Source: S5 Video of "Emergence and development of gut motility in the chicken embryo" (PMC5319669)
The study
The authors dissect guts from chicken embryos at successive embryonic days, film them by time-lapse, and describe if and how the gut wall moves at each stage and in each region. Other experiments test the role of neurons and calcium and use organ culture.

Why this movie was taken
It is the embryonic day 8 (E8) example in the stage-by-stage description of untreated guts. The gut was freed of mesentery and straightened. By the methods for E7 to E9, it rests on a porous membrane wetted from below by DMEM medium, at 37.5°C. Single panel, greyscale, low-magnification stereomicroscope view, no fluorescent marker and no drug. The paper's figure for this stage names hindgut, ileum, jejunum, umbilicus and caecal appendix, but the frames carry no region labels, so which end is which is not marked. Frames are 4 s apart; the printed clock runs from 00:00 to 32:52 min:sec. Scale bar 1000 µm.

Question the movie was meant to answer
Does the gut wall move at this stage and, if so, where, in what direction and how regularly?

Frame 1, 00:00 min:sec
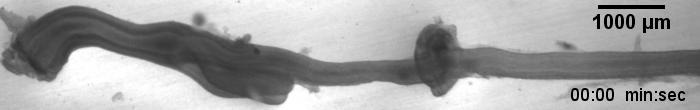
This is an E8 chick gut, a tube of epithelium wrapped in mesenchyme in which a ring of circular smooth muscle has recently differentiated. Contrast comes only from light absorbed by the tissue, so the lengthwise bands in the thicker part probably mark the lumen and wall layers, but muscle and neurons cannot be told apart. Anatomy suggests that the broad, cut-ended segment is hindgut and the blunt lobe beside it a caecal appendix. The narrow tube beyond would be ileum, the collar of tissue the umbilicus (yolk stalk attachment), and the even tube past it jejunum.

Circular muscle shortens when its cytosolic calcium rises, constricting the tube, and if excitation spreads from cell to cell the constriction travels. Other work on embryonic chick gut indicates that these early waves are myogenic: neural crest cells have largely colonised the gut by E8, but neurons are not yet needed to drive them. Longitudinal muscle matures later, so I expect ring-like narrowing rather than shortening.

With no drug and the mesentery removed, the film tests spontaneous activity: where waves start, which way they travel and how regularly. At 00:00 no sharp constriction stands out; the calibre differences look regional, and one frame cannot establish rest.

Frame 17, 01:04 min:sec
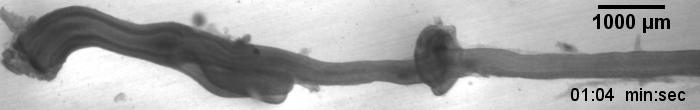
The circular muscle of the whole visible gut starts to contract about half a minute into the film, after a brief spell in which the tube only widens slightly. The presumed jejunum responds most: it holds about 415 to 420 µm until roughly 00:36, then narrows by about a tenth. Both walls move inward, so a muscle ring is shortening. The narrowing appears first about 2.5 mm from the umbilicus, near 00:44, and has reached to within 1 mm of it by about 01:00, so it is spreading toward the umbilicus, aborally if I have the ends right.

The presumed hindgut gives a shallower contraction of some 15 to 20 µm around 00:40 to 00:48, and the presumed ileum near the caecal tip narrows by about 15 µm at 00:40 to 00:48 too. The shared timing suggests that the muscle was recovering from handling and then regained excitability everywhere at once.

The probable cause is a rise in cytosolic calcium passing between coupled muscle cells. The caecal lobe shows no clear constriction, and one event says nothing yet about rhythm.

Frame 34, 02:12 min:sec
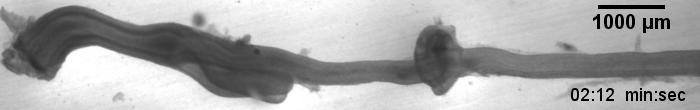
The circular muscle of the presumed hindgut now contracts repeatedly. Rings of narrowing, some 20 µm deep, pass the bend near the cut end at about 01:24 and again at 02:04, following the one near 00:44, so contractions come about every 40 s. Each reaches the part just nearer the caecum some 8 s later, at 01:32 and 02:12. That is spread away from the cut end at about 30 µm/s, anal to oral. Related work reports a similar speed for contractile waves in E8 to E12 chick gut [PMC9465477].

The presumed ileum is active as well. A ring about 15 µm deep begins midway along it just after 01:05 and spreads both ways, and the branch heading for the caecum meets another contraction coming from the caecal end at about 01:45. Neither passes through the other, as expected when each leaves refractory muscle behind it.

The jejunal narrowing reaches the stretch beside the umbilicus by about 01:40. It eases only partly, so tone stays raised while small contractions start on top of it. Repeated calcium release through coupled muscle cells probably drives all three regions. The caecal lobe shows no clear constriction.

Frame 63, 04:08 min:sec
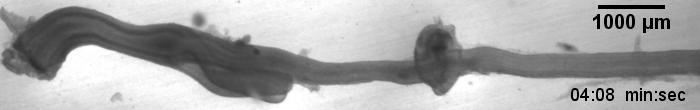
The circular muscle of the presumed hindgut sends wave after wave toward the caecum. Rings pass the bend near the cut end at about 02:36, 03:12, 03:44 and 04:12, roughly every 33 s, and each travels orally at about 30 µm/s, which makes a run of anal-to-oral waves rather than a local twitch. The cause is probably calcium excitation starting near the cut end and spreading through coupled muscle cells. Cutting could itself favour firing there, so this does not locate a natural pacemaker.

The presumed ileum contracts more slowly and in its own time. Much of its length narrows almost together near 02:45 and again near 04:00, about 72 s apart. Such slow, shallow activity fits other work showing that circular muscle between umbilicus and caeca differentiates later than in jejunum or colon [PMC12680748].

The presumed jejunum gives contractions of 15 to 20 µm about every 40 s, at 02:28, 03:08 and 03:48 near the umbilicus, that start at several places and run into each other. So the regions do not share a rhythm, and several independent sources are firing. Beneath the waves, hindgut, ileum and jejunum all go on narrowing slowly.

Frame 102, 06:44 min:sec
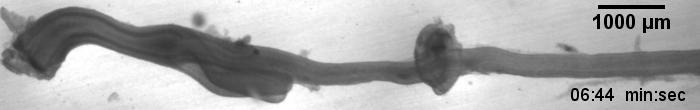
Spontaneous waves now run in hindgut, ileum and jejunum, each region at its own pace. The presumed hindgut contracts about every 30 to 37 s, with rings 15 to 20 µm deep. At the bend the pattern is less orderly than before, as if two nearby sources compete, but the half nearer the caecum still carries clean waves in the oral direction. The dark inner band follows the outer contour, so the muscle ring squeezes the softer mesenchyme and epithelium inside it.

The presumed ileum contracts about every 64 s. Waves entering from the caecal end meet waves coming back from its umbilical side about a third of the way to the umbilicus, and both stop there. Such mutual extinction is what refractory muscle should produce.

The presumed jejunum narrows every 45 to 50 s, at 04:56, 05:36 and 06:24, often starting about 1 mm from the umbilicus and spreading both ways.

The cut end, caecal tip and umbilicus keep their spacing, so there is no measurable shortening. This fits circular muscle acting alone; longitudinal muscle is reported only from about E12.5 in chick intestine [PMC12680748].

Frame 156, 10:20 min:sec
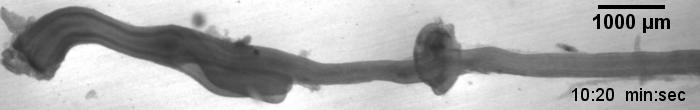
The circular muscle keeps producing waves in all three tube regions ten minutes in. The presumed hindgut contracts about every 33 to 38 s, with rings 15 to 20 µm deep running from the bend to the caecal junction without reversing. They now travel at about 20 µm/s rather than 30. Slower travel probably means weaker coupling or slower recovery of excitability in the muscle, though cooling or drying could contribute.

In the presumed ileum the balance of sources has shifted. Most waves now start near the umbilicus and run toward the caecum, the oral-to-anal direction, at roughly 15 to 20 µm/s, about once a minute. The same muscle thus conducts either way, and direction depends on which end fires first.

The presumed jejunum beside the umbilicus narrows almost in step over about 1.5 mm, near 07:20, 08:12 and 09:40, while its far part sends smaller waves toward the umbilicus about every 36 s. Some of those are lost before they arrive, so the near part keeps a slower beat.

The caecal lobe shows no clear constriction. The underlying calibre is still falling slowly, most visibly in hindgut and jejunum.

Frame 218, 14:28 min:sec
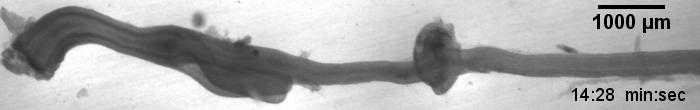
The circular muscle of the presumed hindgut has settled into a regular beat, one wave about every 34 s in its middle, varying by only 2 s or so. The rings are shallower, about 10 µm, and still travel from the bend toward the caecum. A steady interval with falling depth suggests that excitation is reliable while each contraction develops less force, or that the already narrowed tube has less room to shorten.

Near the caecal base these waves meet others coming the opposite way from a source beside the junction, so excitation from the hindgut stops there rather than passing into the ileum. The presumed ileum still carries mixed traffic: waves from its caecal and umbilical ends collide partway along.

The presumed jejunum beside the umbilicus contracts about once a minute, at 11:32, 12:32 and 13:32. The contraction near 13:12 starts about 1 mm from the umbilicus and plainly spreads in both directions.

The cut end also gives one abrupt twitch at 11:28, moving some 20 µm within a single 4 s step and relaxing over the next 20 s, much faster than a travelling ring. Gut length does not measurably change.

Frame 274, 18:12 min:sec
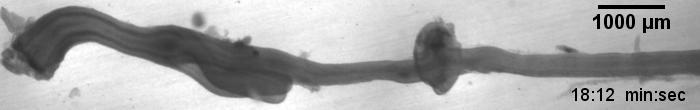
The hindgut rhythm quickens slightly to one wave about every 31 s, steady to within a second or two, with rings still about 8 to 10 µm deep. Waves now start at the bend itself, roughly a millimetre from the cut end, and spread both toward the caecum and back toward the cut. The leading site therefore no longer coincides with the wound, which weakens injury as the explanation for the pacemaker. The preparation can evidently restore its calcium stores between beats.

In the presumed ileum, waves entering from the caecal end, about once a minute, gain ground on those from the umbilical end, and the collision point moves toward the umbilicus. When two sources compete, the one that fires earlier takes over more of the muscle each cycle.

The presumed jejunum contracts every 60 to 65 s beside the umbilicus, at 14:28, 15:28, 16:32 and 17:36, and these waves now mostly travel toward the umbilicus from farther out. Its rings are 15 to 20 µm deep, so this region does not fade.

The cut end twitches once more at 16:52. The caecal lobe shows no clear constriction, and landmark spacing is unchanged.

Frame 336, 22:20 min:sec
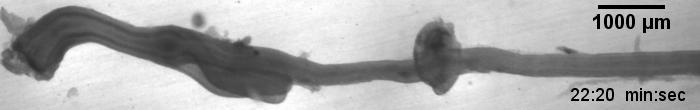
One source beside the caecal base now drives the presumed ileum. It fires about every 43 s, and its waves run along the ileum toward the umbilicus, with almost none coming back. They are shallow, some 5 to 10 µm. The same source sends waves the other way into the end of the hindgut, where they meet the hindgut's own.

The presumed hindgut beats faster, about every 30 s, with rings of only 7 to 8 µm from the bend to the caecum at under 20 µm/s. Two neighbouring regions holding different rates means hindgut excitation is not driving the ileum: the waves extinguish one another at the junction, and coupling there may also be weak.

The presumed jejunum carries the strongest rings, 15 to 20 µm, about every 50 to 60 s near the umbilicus. They start far from the umbilicus and travel to it at about 20 µm/s. The narrowing near 20:56 is one of these, reaching the stretch 600 µm from the umbilicus at 21:20. Waves in ileum and jejunum thus converge on the umbilicus, anal to oral in one and oral to anal in the other.

The cut end twitches at 18:48. Landmark spacing is unchanged.

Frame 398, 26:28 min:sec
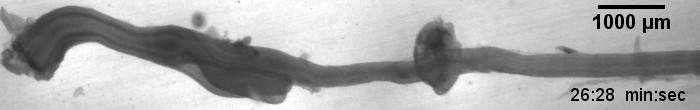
The presumed ileum does two things at once: it carries shallow contractile waves and it is slowly pushed sideways. Near the caecal junction both walls shift the same way by about 20 µm between 22:20 and 26:28 while mean calibre stays close to 315 µm, so the displacement is bending or resettling, not muscle shortening. On top of it, rings only 5 to 8 µm deep run from the caecal base toward the umbilicus, leaving the caecal end about every 42 to 46 s.

The presumed hindgut recovers in strength. Rings at the bend deepen again to nearly 20 µm, at a steady interval of about 30 s, and from the bend they spread both to the caecum and back toward the cut end. The oral-going branch moves at about 15 µm/s. The earlier fall in depth was therefore not exhaustion of the muscle.

The presumed jejunum repeats about every 48 s, each ring starting far from the umbilicus and reaching it at close to 20 µm/s. The interval varies little now.

At 24:16 the cut end gives its sharpest twitch so far, moving almost 40 µm in one 4 s step and drawing the bend with it. The caecal lobe shows no clear constriction.

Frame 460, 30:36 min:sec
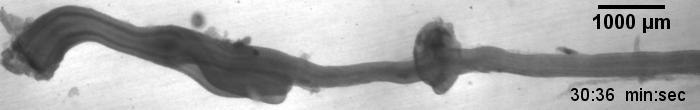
The gut now holds a stable pattern of waves from few sources. The presumed jejunum contracts every 45 to 50 s, with rings of about 15 to 20 µm that start far from the umbilicus and travel to it at about 16 µm/s. One passes the site 600 µm from the umbilicus at 27:04, 27:52, 28:40, 29:24 and 30:12. Its resting calibre no longer changes by more than a few micrometres, so the wall movements here are passing waves rather than easing of tone.

The presumed ileum is still paced from the caecal base, about every 43 s, by rings some 6 to 8 µm deep that run toward the umbilicus. Some fade before they arrive, so the umbilical part beats more slowly. Brief sideways sways of the whole ileum near 28:20 and 29:30 move both walls together and are not contractions.

The presumed hindgut beats about every 31 s, nearly 20 µm deep at the bend, and each wave splits there into one branch toward the caecum and one toward the cut end.

The cut end twitches at 27:12 and 30:12. Other work on older chick embryos finds acute contractions of the cloaca that tug on the hindgut [PMC10245550]; these twitches may be an early form, if cloacal tissue remains.

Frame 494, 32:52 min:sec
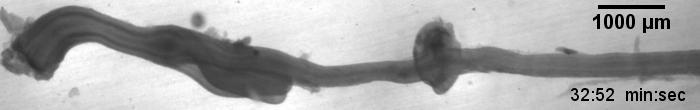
The circular muscle of all three tube regions is still contracting rhythmically as the film ends. In the presumed hindgut a ring passes the bend at 31:12, 31:44 and 32:16, every 32 s. The last reaches the caecal side of the bend at 32:28 and a point some 600 µm from the first at 32:44, which is about 20 µm/s away from the cut end, anal to oral. Because both walls draw in and successive sites follow in order, wave after wave, this is spread of excitation and not separate local contractions.

The presumed ileum still conducts waves only 6 to 9 µm deep from the caecal base toward the umbilicus at about 14 µm/s. The presumed jejunum sends rings of 15 to 20 µm the opposite way, to the umbilicus from beyond it, at about 15 µm/s and 45 to 50 s intervals, at 31:00, 31:44 and 32:36. The caecal lobe stays quiet, in keeping with late muscle formation at the caecal tips [PMC12680748].

Spontaneous motility in this gut is thus shallow, rhythmic and spread along the tube, with a separate source and direction in each region. Propulsion in a single direction has not been established at this stage.

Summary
This E8 gut is a tube of epithelium and mesenchyme in which a young ring of circular smooth muscle contracts without drugs. Contraction probably follows calcium waves passing between coupled muscle cells; other work on embryonic chick gut shows that neurons are not yet needed [PMC8206791] and that calcium waves at E9 depend on gap junctions [PMC11458798].

After about half a minute of near rest, presumed hindgut, ileum and jejunum all began to contract, and all three carried waves to the end. Hindgut rings, 7 to 20 µm deep, came every 40 s at first, then every 30 to 31 s, shallowest around 15 to 22 min and deeper again later. The ileum carried the weakest waves, about 5 to 15 µm, every 60 to 70 s early and 42 to 55 s later. Jejunal rings of 15 to 20 µm came about every 40 to 60 s. Beneath the waves the whole tube narrowed slowly, mostly in the first 10 to 15 min: jejunum by nearly a fifth, hindgut by about 15%, ileum by about a tenth. The cut end gave occasional abrupt twitches. The caecal lobe showed no clear constriction, and gut length did not measurably change.

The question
The movie answers this. The wall moves in hindgut, ileum and jejunum, by travelling circular constrictions. Direction differs by region. Hindgut waves run from the bend near the cut end toward the caecum, anal to oral if the ends are identified correctly, slowing from about 30 to 15 to 20 µm/s; from about 15 min a second branch runs back toward the cut. The ileum first carries waves from both ends that collide, mostly from the umbilicus toward the caecum at 7 to 10 min; from about 18 min, waves run almost only from the caecal base toward the umbilicus. The jejunum starts with several sources and both directions, but from about 15 to 18 min its waves travel toward the umbilicus. Hindgut timing is regular, within 1 to 3 s for most of the film; ileum and jejunum are irregular at first and steadier after about 20 min. The measurements are from one gut, and calcium was not imaged.

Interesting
1. The whole tube narrowed slowly while the waves ran. Rising muscle tone after dissection or warming could explain this, but so could drying or settling on the membrane. In the paper's film of another E8 gut, ileum and hindgut widened without calcium, showed no waves, and narrowed as waves returned with calcium, which favours tone. Confidence is moderate. Calcium removal after 15 min should make this gut widen if tone is the cause.

2. Hindgut and ileum meet without merging: late in the film the hindgut beats every 30 to 31 s, the source beside the caecal base every 43 s, and opposing waves stop where they meet. Refractory muscle would extinguish colliding waves [PMC9465477], but lasting different rates also suggest weak coupling at the junction. Confidence is moderate. Silencing one source by cutting or cooling, while filming calcium, would show whether the other then crosses.

3. A single source takes over each region with time. In the ileum the caecal source displaces waves from the umbilical side, and in the hindgut the leading site settles at the bend, about a millimetre from the cut. Competition between spontaneously firing, refractory muscle may be enough; no special pacemaker cell is needed. Injury at the cut seems less likely as the driver, because the leading site lies away from it. Confidence in the locations is good, in the cause low. Filming an uncut hindgut with its cloaca, and blocking gap junctions, would separate these explanations.

